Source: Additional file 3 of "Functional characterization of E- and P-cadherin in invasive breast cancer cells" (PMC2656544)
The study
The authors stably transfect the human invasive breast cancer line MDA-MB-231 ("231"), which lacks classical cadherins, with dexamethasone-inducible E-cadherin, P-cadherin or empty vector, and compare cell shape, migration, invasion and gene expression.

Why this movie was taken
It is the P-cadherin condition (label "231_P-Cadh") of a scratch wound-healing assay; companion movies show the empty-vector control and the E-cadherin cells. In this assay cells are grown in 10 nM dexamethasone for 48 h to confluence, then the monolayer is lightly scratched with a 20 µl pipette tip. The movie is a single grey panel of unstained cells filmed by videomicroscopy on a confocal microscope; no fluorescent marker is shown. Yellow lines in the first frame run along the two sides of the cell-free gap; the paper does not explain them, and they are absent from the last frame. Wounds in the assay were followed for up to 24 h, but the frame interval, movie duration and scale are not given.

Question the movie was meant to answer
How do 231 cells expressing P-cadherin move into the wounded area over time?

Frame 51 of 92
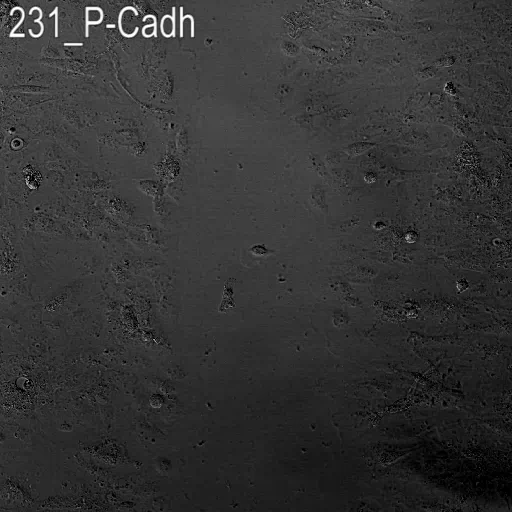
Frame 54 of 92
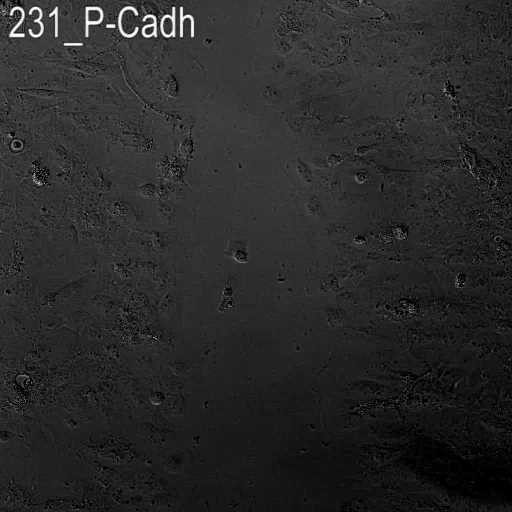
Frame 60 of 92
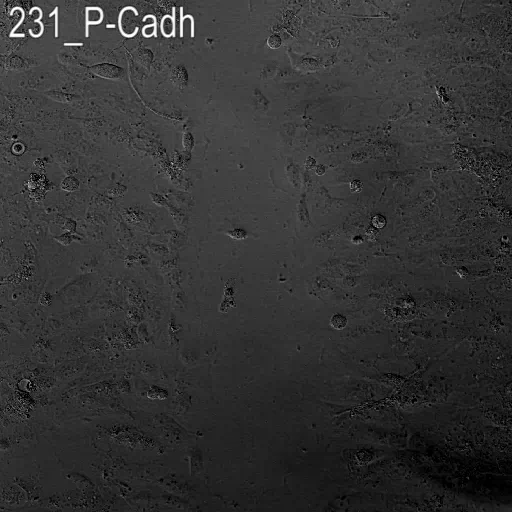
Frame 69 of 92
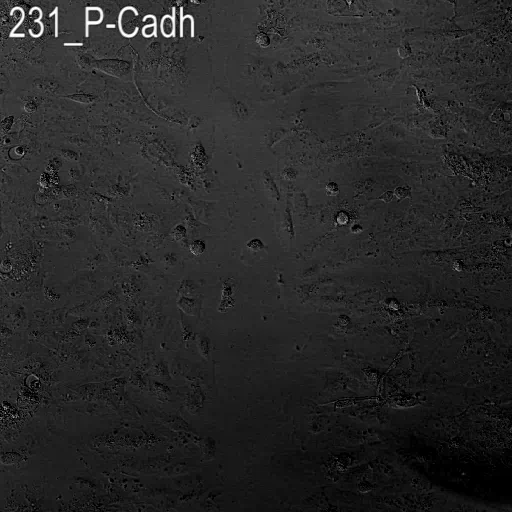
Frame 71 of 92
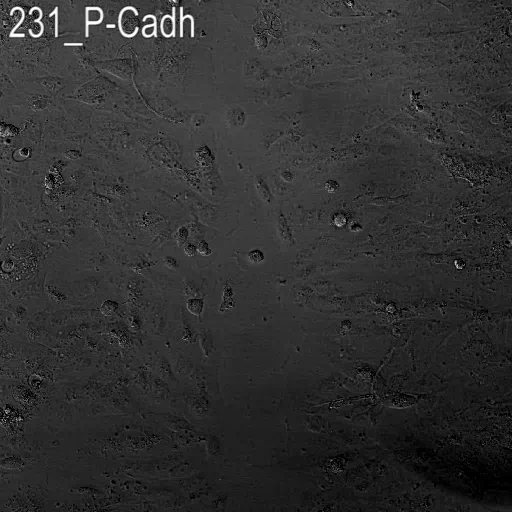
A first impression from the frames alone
A round cell and a small dense body separate, then the round cell moves in a burst, overtakes the body and parks beside it. Seen: the clump resolves into a small dense body nearer the gap and a sphere farther back (frames 49-57). Between about frames 57 and 65 the sphere moves gapward much faster than the small body, passes it, and then stays next to it to the end without visible spreading. The notes treat these as two round bodies and do not describe the overtaking. Inference: the sphere is not simply carried by the sheet in this interval; it may move in a rounded, bleb-driven way, be carried over the sheet by other cells, or be pulled by a tether to the body. The earlier separation also weakens stable engulfment and allows release or transient attachment.

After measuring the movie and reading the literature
Round cell outruns its sheet, overtaking a particle
Once, in one wound-healing movie, a round cell moved about three times as far as the surrounding breast cancer sheet over seven image intervals, passed a small dense body and stayed near it; ordinary crawling or carriage by a neighbouring cell could explain this, but the cause could not be tested.

This is one event in one movie, and its cause could not be tested: a single unstained plane gives no height, viability or membrane. Within that limit the first reader's observation holds.

A clump in the right-hand part of a P-cadherin MDA-MB-231 sheet opens at frames 47-49. A small dense body runs gapward first, by about 40 px up to frame 53. A sphere follows. After duplicated frames were removed and the movie registered, the sphere moved 47 px gapward in the seven real intervals of frames 57-65, the dense body 8 px, and the sheet 10-17 px in three choices of region. Only 12 of 693 sheet patch-steps were as fast as 6 px, against 5 of the sphere's 7. The x order reverses between frames 64 and 65 with about 15 px of vertical clearance and distinct shapes, so this is not an identity swap. Neither refuting condition set by the first reader is met.

The meaning is less special. The sphere's speed is within that of the one lone cell measured in the gap, though its net run is longer (48 against 37 px). Round bodies slip against their sheets in both companion movies, by up to 25 and 20 px against 35 here, but the whole sequence was not seen in the three companion tracks inspected. One of these, an E-cadherin cell with a round bright body, crawls behind a clear lamella, so roundness need not mean amoeboid movement.

Are the bodies attached? Textured material lies on the line between them, ranking first of 30 directions in 7 of 8 testable frames up to 60. Against attachment, the later shared drift is weak: totals over 66-91 agree, but the two halves do not, step correlations are absent or negative, and the nearby sheet moved only 16 px more than the pair. I had first compared the pair with a distant sphere that moved 48 px, which overstated the difference.

The favoured account, at about even odds, is ordinary crawling by a thin cell that carries the dense body and then brings the rounded cell after it. A self-crawling round cell and a dead cell moved by neighbours remain open. Bleb-driven movement has little support.

The source text passages, all four figures and both supplementary documents do not report it. The nearest opened result is zebrafish epithelia pushing apoptotic cells. What is left as new is one unexplained sequence of modest interest.

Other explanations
1. The round cell crawls on a lamella too faint to see (about 27%). For: an E-cadherin cell with a bright round body advances behind an obvious lamella, and the patch lies ahead of the sphere early in the burst. Against: no lamella is seen and the patch ends behind the sphere.
2. A dead or dying rounded cell pushed or dragged over the sheet by neighbours, with no attachment to the body (about 17%). For: it stays round in frames 51-91, perhaps near 6 h if the interval is about 10 min as on the companion clocks (inference), long for mitosis; the loose later coupling fits; round bodies slip as a group in the control movie. Against: it stops close to the body, which would be chance; only 12 of 693 sheet patch-steps are as fast.
3. Bleb-driven migration (about 4%). For: a small bright bud in frames 63-69. Against: it appears late and persists as the sphere slows.
4. Sheet flow, identity swap, drift or duplicate frames (2% or less): against, -47 v -10 to -17 px, distinct shapes, registration.

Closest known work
Nearest opened: PMC13522565 (passages). Zebrafish epithelial arms push apoptotic targets and move them without target motility. Same: round bodies moved by neighbouring cells. Different: embryo, identified apoptotic cells, arms imaged; no wound sheet and no overtaking. Left as new: only the sequence seen once here, without a mechanism.
PMC9016622 (passages opened): a subpopulation of MDA-MB-231 cells blebs spontaneously; no burst migration in a sheet in those passages.
PMC3728300 (passages opened): epithelial cells can tether apoptotic cells through CD14; no carriage by migrating cells in those passages.
PMC12528690 (abstract only): dying cells leave a bound footprint; loosely related.
PMC2656544 (source, passages and all figures opened): collective migration only.

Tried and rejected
Identity swap: rejected. Passive sheet flow: rejected in three regions. Drift: registered. Shared later drift as proof of attachment: withdrawn as strong evidence, because it fails in sub-windows and step by step and the local sheet moves 26.5 px, not 48. Automatic patch tracking: failed in six frames. Bridge texture after frame 60: not testable. Comparing rates between conditions: only 2 main tracks. Seven literature searches found no report of this sequence; weak evidence of absence. Not possible here: z-stack, membrane or viability dye, force test.

